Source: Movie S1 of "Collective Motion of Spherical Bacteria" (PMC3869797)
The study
The authors film the motile, flagellated bacterium Serratia marcescens in small drops of liquid culture and measure how the cells move at different cell densities, with rod-shaped cells of the same strain as a comparison. Cells of this strain are rods during exponential growth and shorten to about 1 µm, roughly spherical, in overnight cultures.

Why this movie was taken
It is the raw, compressed example of the basic recording. Wild-type strain 274 was grown for 18 h in LB broth at 30 °C, and a drop (5 µl in the basic protocol) was placed on glass and viewed from above by phase contrast, 60X objective, focused on the drop's upper surface. No stain or fluorescent marker is used; cells are dark on a lighter grey background. Single panel, frame 60 µm wide. The average fraction of area covered by cells is 0.67. The caption says it plays in real time; the camera recorded 100 frames per second, but the file's frame interval is not stated. No clock or scale bar is printed.

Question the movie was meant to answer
How do roughly spherical bacteria move at the surface of a drop, and how does each cell's movement relate to that of its neighbours?

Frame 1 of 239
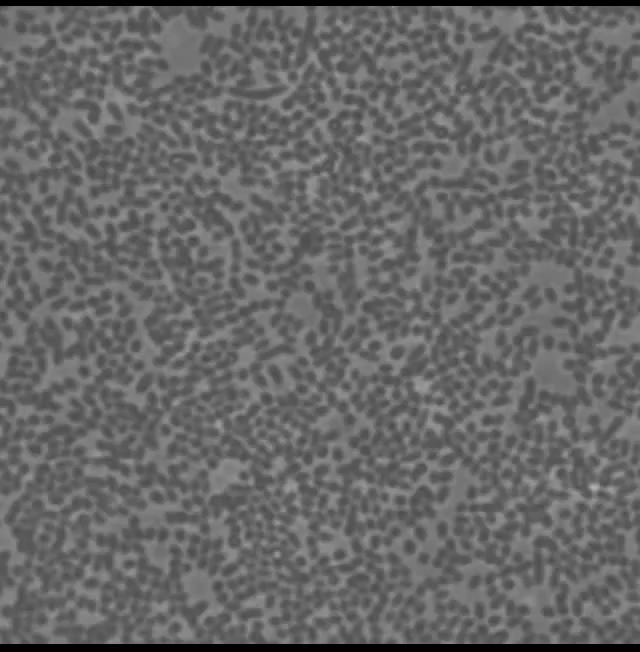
The drop's upper surface holds a dense population of *Serratia marcescens*, each cell a self-propelled swimmer. In this species, as known from other work, rotary motors powered by ion flow across the membrane turn helical flagella, which push the cell forward and stir the surrounding fluid. The flagella are too thin to see here, so phase contrast shows only cell bodies. After 18 h in LB, the culture should be in stationary phase, where division outpaces elongation and leaves short cells. Most bodies fit this, being round to slightly oval and about 1 µm long, but some are short rods or touching pairs, and one near the top is a filament of roughly 6 µm.

Rods can align by colliding side to side; near-spheres have little long axis to align. The experiment therefore asks whether contact and shared flow alone can make neighbours move together. Cells now crowd the surface, probably drawn partly by oxygen, yet remain unevenly packed: tight clusters adjoin cell-free pockets a few micrometres wide, leaving room to move. Fainter, blurred bodies probably lie just below the focal plane. Elongated cells share no direction across the field, though a still frame cannot reveal whether their velocities are coordinated.

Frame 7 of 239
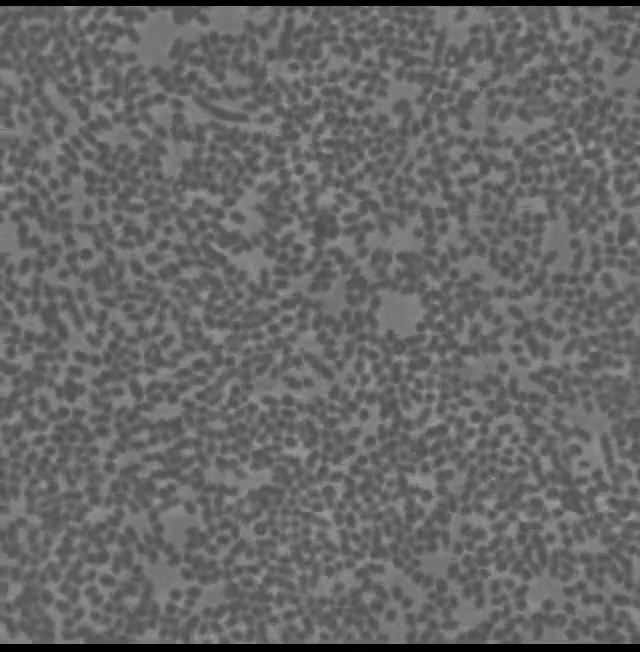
Neighbouring cells already turn together in one counterclockwise swirl, so the surface is not simply drifting. The swirl is centred above and left of mid-field and is roughly 25 µm across. Along its top, the filament and the cells bordering a large gap shift left by about 2-3 µm, the filament also tilting as it goes. Cells on its left side move down, those around a gap near the centre carry it about 3 µm right along the lower side, and toward the right edge a third gap moves upward. Flagellar thrust, passed on through contact and stirred fluid, probably drives this; slow drop-scale flow could add to it, but uniform drift could not close such a loop.

The currents also remodel the packing. Cells near the centre draw apart and open a new pocket about 4 µm wide, while others fill in a pocket on the right. This is far too quick for growth or death, so cells are being redistributed. Most bodies are short and only slightly oval, so the coordination does not seem to need a shared body orientation.

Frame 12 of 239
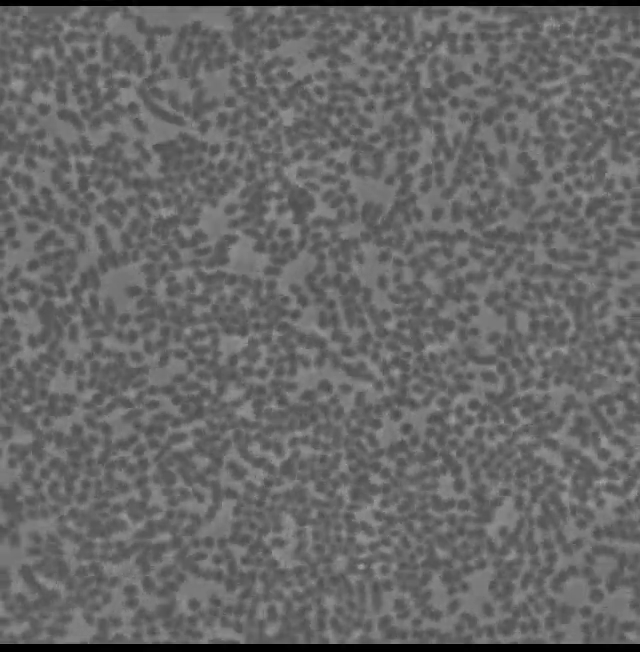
The cells keep turning counterclockwise, and their swirl widens until its loop spans roughly 40 µm. The filament and its neighbours travel about 5 µm further left along the top. Cells left of centre go down, closing the left side; those bordering pockets in the lower left go right by 3-4 µm, and a pocket in the lower right drifts right and up. Cells around the central pockets, on the inner right side, go up and left by about 4-6 µm. Neighbours on each side of the loop share a direction, while cells across it move oppositely.

Cells in different parts of this flow move at different rates, which stretches the packing. Those around the recently opened central pocket shear it from round to a curved slit and then largely fill it, while others part to open a new pocket about 4 µm wide to its left. The filament tilts roughly 15° more, probably turned by uneven flow along its length. Contact and flagella-stirred fluid remain the likely couplings, but these frames cannot separate them.

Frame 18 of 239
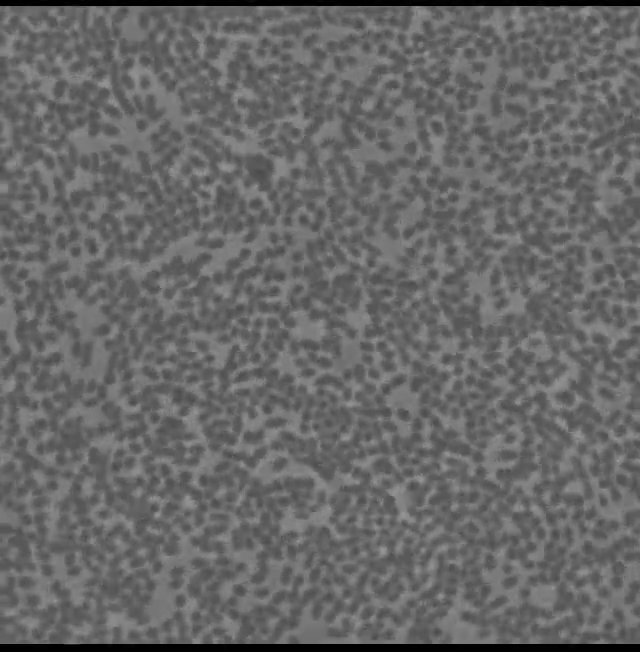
The swimmers' counterclockwise swirl grows to about 45 µm across, nearly filling the view, while its centre shifts toward the lower left. Cells around the large pocket on the left carry it about 5-6 µm down and outward, those along the lower edge move right by several micrometres, those near the right edge go up, and cells right of centre go 5-7 µm up and left. Neighbours thus circulate together over many cell lengths, although most are short and only slightly oval. A dark clump travels about 5 µm with them, intact.

The leftward stream also appears to split. The filament rides left and upward and steepens by about 25°, while the left pocket descends and stretches lengthwise, and central pockets shear into slanted slits. Cells separating along these branches would stretch the packing and could turn the filament passively.

Cells shift about 0.6 µm per frame on average and about 1 µm at most. At 25-30 frames per second that is only about 15-30 µm/s. The same study's velocity map at this density (Movie S2) shows large areas above 40 µm/s, so each frame may cover less time. Either pace suits flagellar swimming. In models with contact alone, short self-propelled bodies jam instead of swarming (PMC6419441), which favours a part for fluid coupling.

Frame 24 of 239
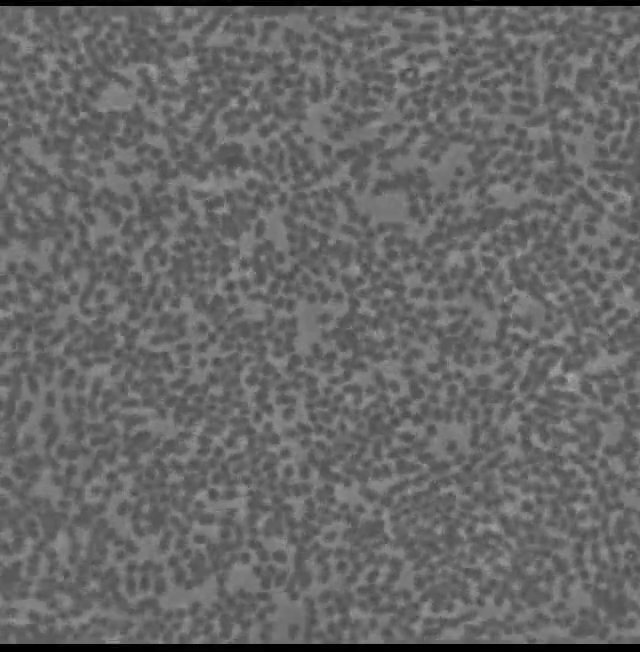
The current is faltering in its upper and central parts, and neighbouring cells lose speed together. The cells carrying the dark clump travel about 3 µm left and up, most of it early in the interval. Those around a pocket just above centre lift it by about 3-4 µm, then nearly stall. On the left, the cells bordering the descending pocket still go several micrometres down and outward, and many slightly elongated cells there now point along that path. The swirl is therefore changing unevenly rather than stopping everywhere.

A shared slowdown need not mean weaker flagellar motors. Cells swimming in less similar directions would partly cancel one another's push on the fluid, and opposing currents could do the same. In other dense bacterial suspensions, swirls form and decay this way.

As the flow changes, cells invade and break up the large pocket beside the filament and close much of the slanted slit. Such mixing probably disrupts local groups, although the clump still holds together.

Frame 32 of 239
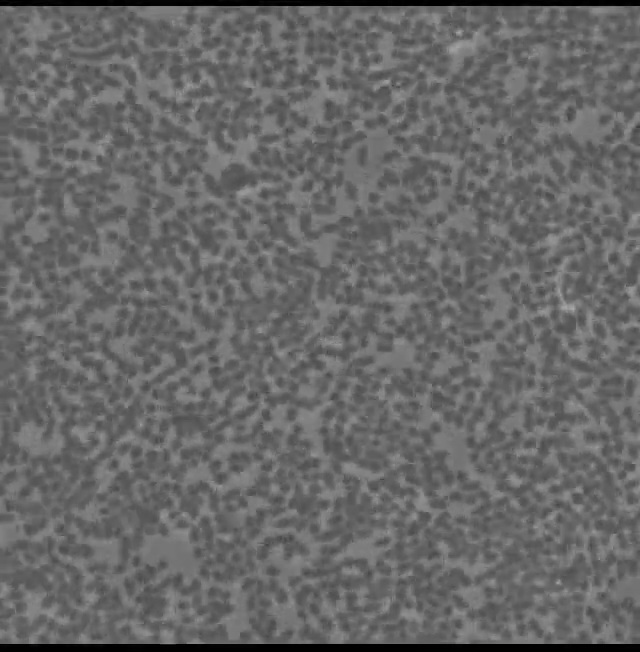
The slowdown gives way to a change of direction, so the swirl is being replaced rather than running down. Left of centre, cells that had streamed outward now appear to carry two small pockets about 4-5 µm inward and then down, part of a broad stream running right across the field, while the dark clump stops rising and sinks about 2 µm, still intact. Near the upper right edge, cells keep moving up by several micrometres, so the new stream bends there into a partial counterclockwise turn. Cells along the lower right also stream right and down, yet one pocket above them shifts only about 1 µm, so fast and nearly still regions lie close together. A reversal this quick argues against failing motors; more likely, neighbours' combined thrust has reoriented.

Where left-hand cells meet these differing flows, they shear a pocket into a slanted slit. Slightly elongated cells there, many upright before, now line up in short diagonal files. Shear could turn such bodies, with contact helping to hold the files, so residual elongation may still contribute local order, although the rounder cells move with them.

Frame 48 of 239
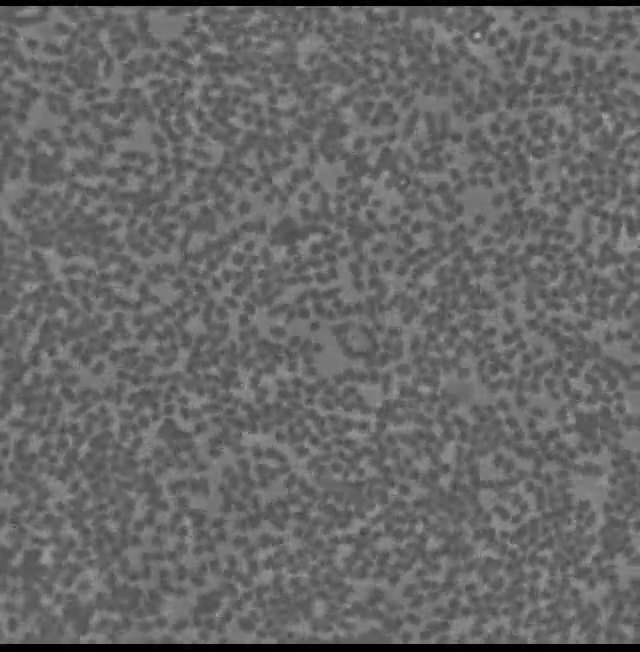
The new motion strengthens and then starts to curl clockwise. Cells carry the dark clump about 3 µm down, then turn it to the right, for a net shift of roughly 7 µm; later it barely advances. By about frame 44, cells in the lower left rise, those right of centre stream down and right, and those near the lower edge move left, which together make a clockwise swirl below centre. In the upper right, cells first turn the opposite way: one stream descends right of centre, while cells near the edge, with a bright body, rise by 6 µm or more. Uniform drift still cannot explain such opposed turns. Fluid stirred by many flagella probably helps match neighbours' velocities, with contact contributing.

Unequal flow also reshapes the packing. Cells draw apart around a central pocket, widening it to about 4-5 µm, then shear it into a slit and largely fill it, while another pocket opens below. The clump flattens without dispersing. It may be adhering cells, since crowding alone would probably let shear scatter them, though a dense debris particle is possible.

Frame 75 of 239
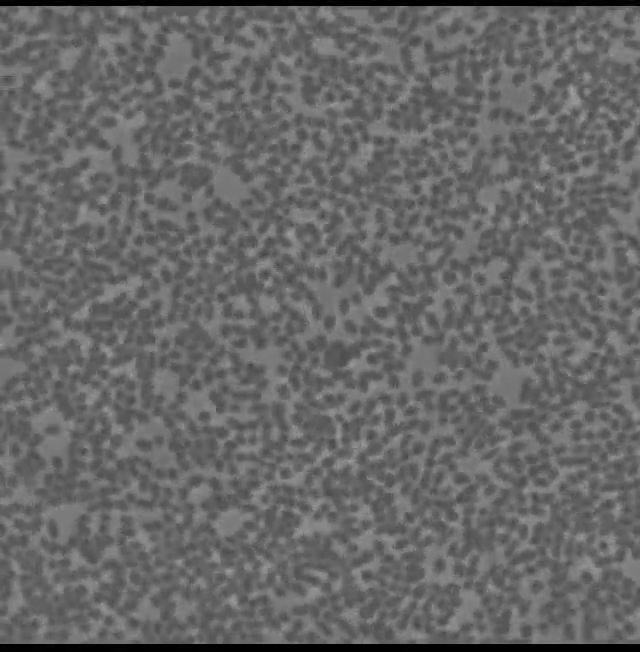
The population completes a clockwise swirl, opposite to the first. By frames 54-60 it is a closed loop about 40 µm across: cells rise on the left, cross rightward above, descend on the right and return leftward near the lower edge. Its centre then moves upward. The clump is carried right and down, then curves down and left, covering about 14 µm at a fairly steady pace. Later, cells bordering a pocket in the lower left appear to sweep it left by about 11 µm and upward, while those around pockets left of centre carry them up by several micrometres. Opposite turns arising on one surface within moments argue against imposed drop-scale circulation and fit flow driven by the swimmers, though fluid coupling and contact remain inseparable.

Motion is still patchy: cells around an upper-right pocket reshape it but keep it within about 3 µm of its place for much of the interval. The clump changes from flat and tailed to rounder without dispersing, so it is probably bound together, or debris, and follows its neighbours' flow passively. Short, slightly oval cells keep following these currents, with only short local files among the longer ones.

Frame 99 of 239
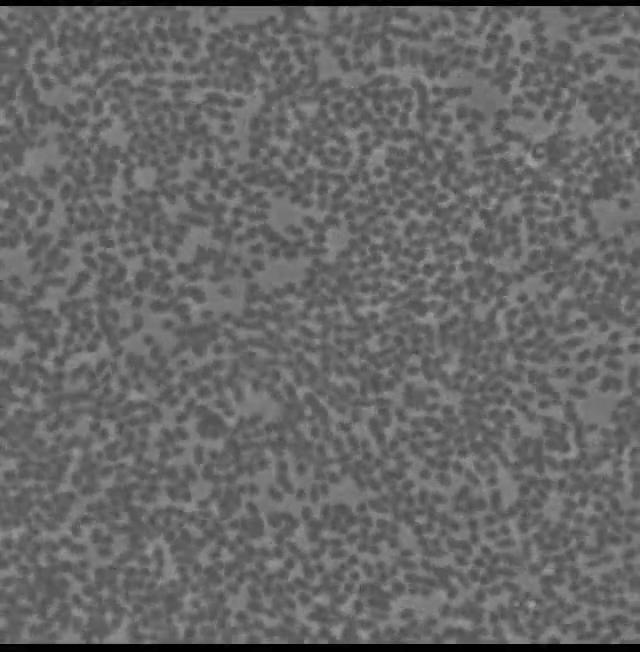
The clockwise swirl first holds as a closed loop, about 25-30 µm across and centred above mid-field, then gives way to a stream. Near frame 82 cells descend on its right, where a bright body near the edge sinks about 4 µm, run left along its lower side and rise on its left. Its lower limb then lengthens leftward, and by frame 94 a counterclockwise eddy turns briefly beneath it, so neighbouring swirls rotate oppositely like meshed wheels. The clump runs about 9 µm left and down, veers more directly left, then covers only about 5 µm in the second half. Cells slow across the field near frame 90, to roughly two-thirds of their earlier pace, but regain it by the end as they stream left and upward together. A recovery this quick suits neighbours' pushes falling out of step, without weaker motors.

Cells just right of the clump first carry a pocket about 5-6 µm the same way, then appear to shear it into a slit and close it. Above it, slightly elongated cells briefly form near-horizontal files, but this order has loosened by the end. Local alignment therefore looks short-lived, perhaps produced by shear. The clump stretches and rounds again yet remains intact, supporting adhesion or debris.

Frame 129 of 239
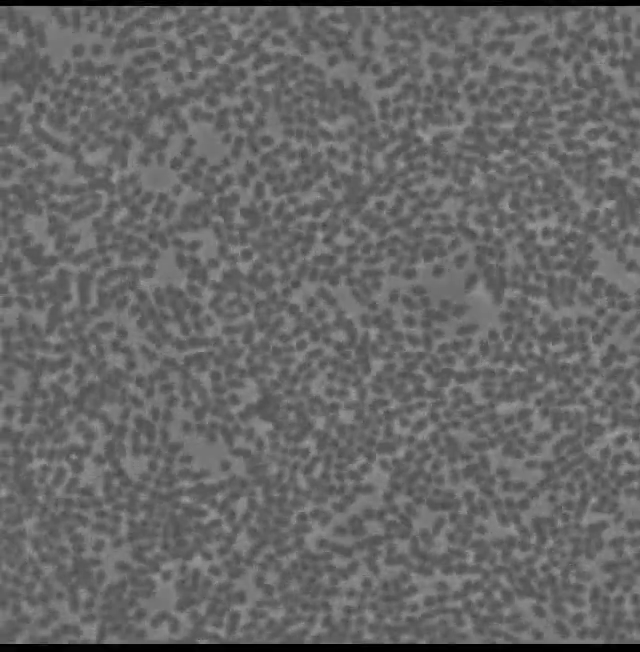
The swimmers swing almost the whole field from a leftward to a rightward current. Near frame 104 most cells stream left or up-left; by frame 110 more of them point upward, and by frame 121 nearly all move right, with about four-fifths of their summed speed in one shared direction, the strongest agreement of the movie so far. Collective flow can thus briefly exceed the 60 µm view.

The clump records the swing: it drifts left, turns up, sweeps right, then bends down, a path of about 17 µm that ends only about 5-6 µm from its start. It is fastest on the rightward leg, covering roughly 5 µm in the time the slow leftward and upward legs took for 2-3 µm. Its loop is about 10 µm wide, but a stream that turns with time draws such a loop without any eddy of that size. Only near the end do cells left of centre close a clockwise turn, rising near the left edge and descending left of centre, while those right of centre carry a pair of pockets right and down by several micrometres.

Slightly elongated cells at the left form short side-by-side ranks at the end, but their rounder neighbours show no shared axis. Velocity coordination again outreaches body alignment, favouring fluid coupling, with contact still possible.

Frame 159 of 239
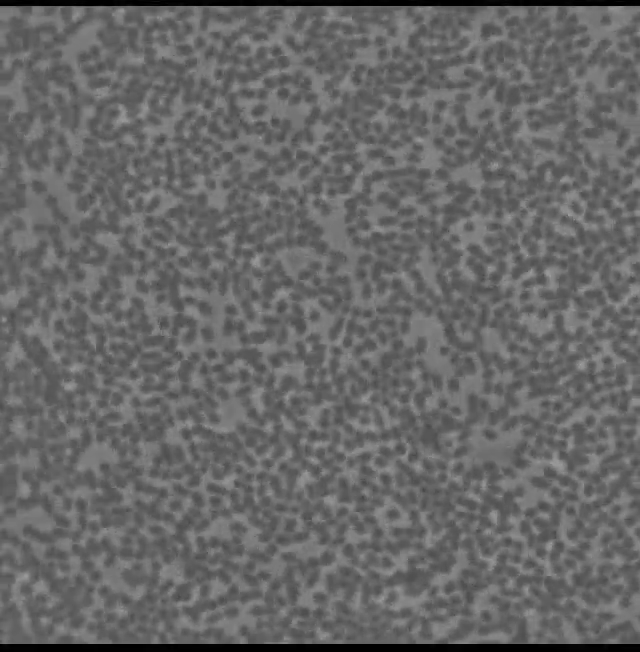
The cells' broad rightward current breaks up into two swirls turning opposite ways. By frames 142-150 cells left of centre circle clockwise and those right of centre circle counterclockwise, and between them both swirls push a common lane of cells downward. The clump barely shifts at first, then joins this lane and runs right and down, nearly straight, for about 17 µm, flattening near the end without dispersing. Such lanes between swirls carry bodies from one part of the surface to another, so the flow probably mixes the population as well as stirring it locally.

Each side of the pair has its own direction. Early on, cells in the upper left appear to carry pockets up and right. Right of centre, cells first hesitate, then rise and move left along the far side of the counterclockwise swirl. Near the centre, cells open a pocket of about 3 µm, carry it down and refill it.

Some longer cells right of centre end in short, near-horizontal files, while most neighbours are short and share no axis. Paired opposite swirls are also seen in other dense swimming bacteria. Velocity matching therefore still fits fluid coupling, without excluding contact.

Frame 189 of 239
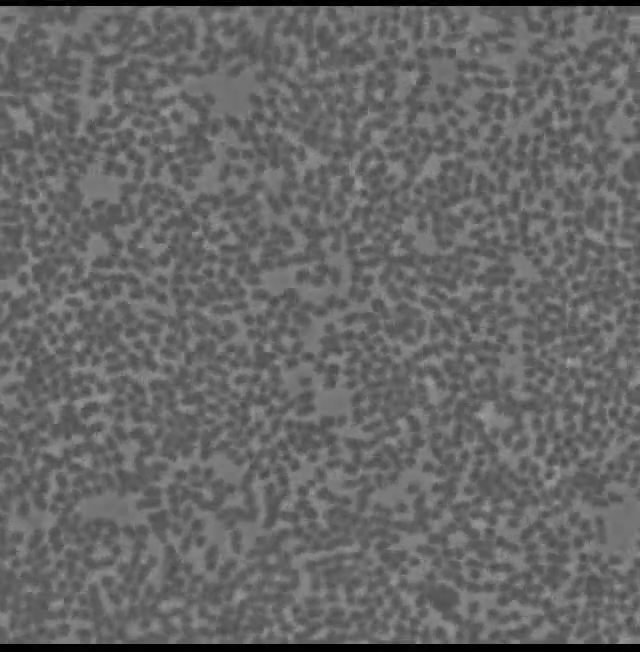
The swimmers' downward lane loses strength at its lower end, then gives way to a return flow. The clump, now near the lower edge, drifts about 7 µm right and 3-4 µm down while slowing almost to rest by about frame 177. Its neighbours then carry it about 4-5 µm left and slightly up, speeding up late. This return is the lower limb of a clockwise eddy that cells in the lower left complete between about frames 166 and 186: they rise near the left edge, cross right below mid-field, descend and come back left along the bottom. Above it, cells form a new downward stream some 20-25 µm wide, and those near the centre take pockets about 3 µm down. Cells around a right-edge pocket meanwhile keep it within about 1 µm.

A stall followed by reacceleration again favours changing agreement among neighbours' thrusts over failing motors, since cells elsewhere keep their speed throughout. Local body order stays patchy: in the lower part, some longer cells now form upright files only micrometres from a near-horizontal rank, while most neighbours are short. Such differently oriented patches argue against one shared body axis guiding the current, although contact may still align cells locally.

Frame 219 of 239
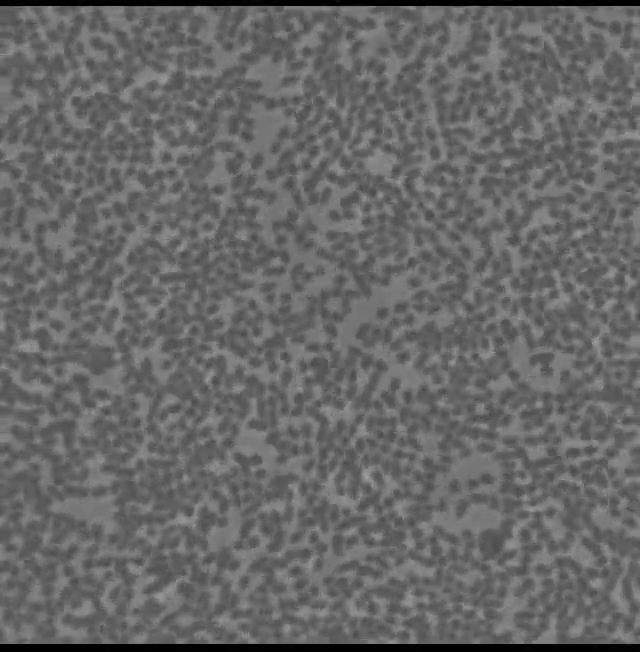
The swimmers first turn the central downward stream into a counterclockwise swirl in the upper right, then replace it with streams running right and upward. At frames 194-198 cells descend near the middle, cross right, rise near the right edge and return left along the top; the lower-left clockwise eddy has gone. From about frame 201 the rising side widens into an upward stream, fed from the left by rightward-moving cells. In the lower right, cells carry the clump about 2 µm further left, then sweep it about 5 µm right and 3 µm up before it nearly stalls. Near the centre, cells appear to carry a pocket right, then up, by about 5 and 7 µm. This pocket keeps moving while the clump, roughly 25 µm away, is almost at rest, so coordination remains regional. A sudden jump of the whole pattern after frame 198 probably marks missing recording time, not a burst.

Unequal flow again remodels the packing: the central pocket shears into a slanted slit, and cells part just above the clump, leaving a short row of bodies between two pockets. Slightly elongated cells below centre briefly form fanned and upright files, which loosen as the stream shifts. This transient order fits turning by shear or contact, rather than a lasting shared axis. The intact clump still suggests adhesion or debris.

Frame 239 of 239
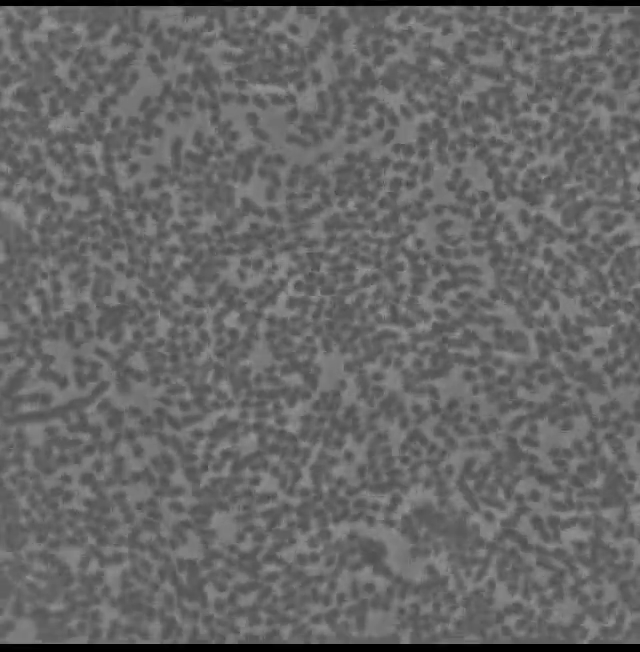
The swimmers curl their right-and-upward stream into a clockwise swirl right of centre, closed and about 25-30 µm across by frames 226-230, whose centre then shifts up and left. Cells there carry a pocket about 6 µm right and 3 µm up over the top of the swirl, then down by 5-6 µm on its right side, shearing it into a long slit that they apparently split. In the lower right, outside the loop, cells carry the clump about 2 µm up, nearly stall, then take it about 3-4 µm down and right, fastest late. Because these distant regions turn down at nearly the same time, flow stirred by many flagella seems a likelier link than contact alone.

The last three frames, 237-239, follow one another but do not connect with the motion before: pockets across the whole field no longer match, and a filament at least 10 µm long appears at the left edge. Probably recording time was skipped or a different field is shown, so this is not evidence of a sudden burst.

Before that break, short, only slightly oval cells repeatedly matched neighbours' velocities without a shared body axis, supporting collective swimming that does not require rod-like alignment.

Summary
Flagellated *Serratia* cells crowd the drop's surface and swim in shifting swirls and streams. Each cell's flagella, too thin to see here, presumably push it forward and stir the fluid that carries its neighbours. With no clock, times are frame numbers. At 25-30 frames per second the movie would last 8-10 s, but cells would then average only about 13-16 µm/s. The study's velocity map at this density (Movie S2) shows much faster motion, so the movie may cover only a few seconds; brief gaps in the recording add to this doubt.

Cells already turned counterclockwise in the first frames, and by frame 18 their loop spanned about 45 µm. It faltered by frame 24 and was replaced by a rightward stream by 32. A clockwise swirl began near 44, was about 40 µm across by 58, and lasted to about 90. Between 104 and 121 nearly the whole field swung from leftward to rightward motion. Two opposite swirls stood side by side at 142-150, with a downward lane between them, and further swirls of both senses followed until 236. The last three frames do not connect with the preceding motion.

Apart from lulls such as frame 90, average speed changed little, so cells' thrusts seem to fall in and out of agreement rather than motors failing. Unequal flow meanwhile opened, sheared and refilled gaps, mixing the population.

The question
Near-spherical cells move collectively: each largely shares its neighbours' direction and speed, while regions farther away move differently. The movie shows this clearly. Agreement between local velocities falls by half at about 10 µm, many cell lengths, and is largely gone by 25-30 µm; it halves in about 10 frames and is gone by about 25, so the swirls are short-lived. Frames 1-18 show the first swirl, 24-32 its replacement, 44-86 the clockwise swirl, 104-121 the field-wide swing and 142-150 the opposed pair. Neighbours do not travel as rigid rafts: the detailed arrangement of a 4 µm patch is almost lost within about four frames.

Bodies are short, roughly 1.2 by 0.8 µm as they appear, and share almost no axis beyond 3-5 µm, so velocity matching outreaches body alignment and does not appear to need it. Slightly elongated cells do form brief local files. Speeds in µm/s remain uncertain, and single cells were not tracked. Fluid coupling seems likely, especially as short bodies jam in contact-only models (PMC6419441), but contact is not excluded. Other densities and rods are not shown.

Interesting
1. One dark clump, about 3 µm wide, stretches and rounds repeatedly without dispersing from the first frames to 236. It moves much as the cells around it do. It could be adhering cells, perhaps an early aggregate, carried passively. Confidence is high that it persists, low about its nature, since debris is possible. Membrane dye and adhesion mutants could test this.

2. A few cells are filaments, about 6 µm at frame 1 and at least 10 µm in the disconnected last three frames, despite the short-celled population. They may have failed to divide, through stress or chance. Their presence is fairly certain, though touching cells could mimic one; the cause is a guess. Membrane and DNA stains, with a stress-response reporter, could test it.

3. Cells open micrometre-wide gaps and refill them within moments. Unequal flow along the surface probably does this, but cells may also swim to and from the layer below. Confidence is moderate for flow, low for exchange. Fast three-dimensional tracking of sparse fluorescent cells, with non-motile mutants as a control, could separate them.

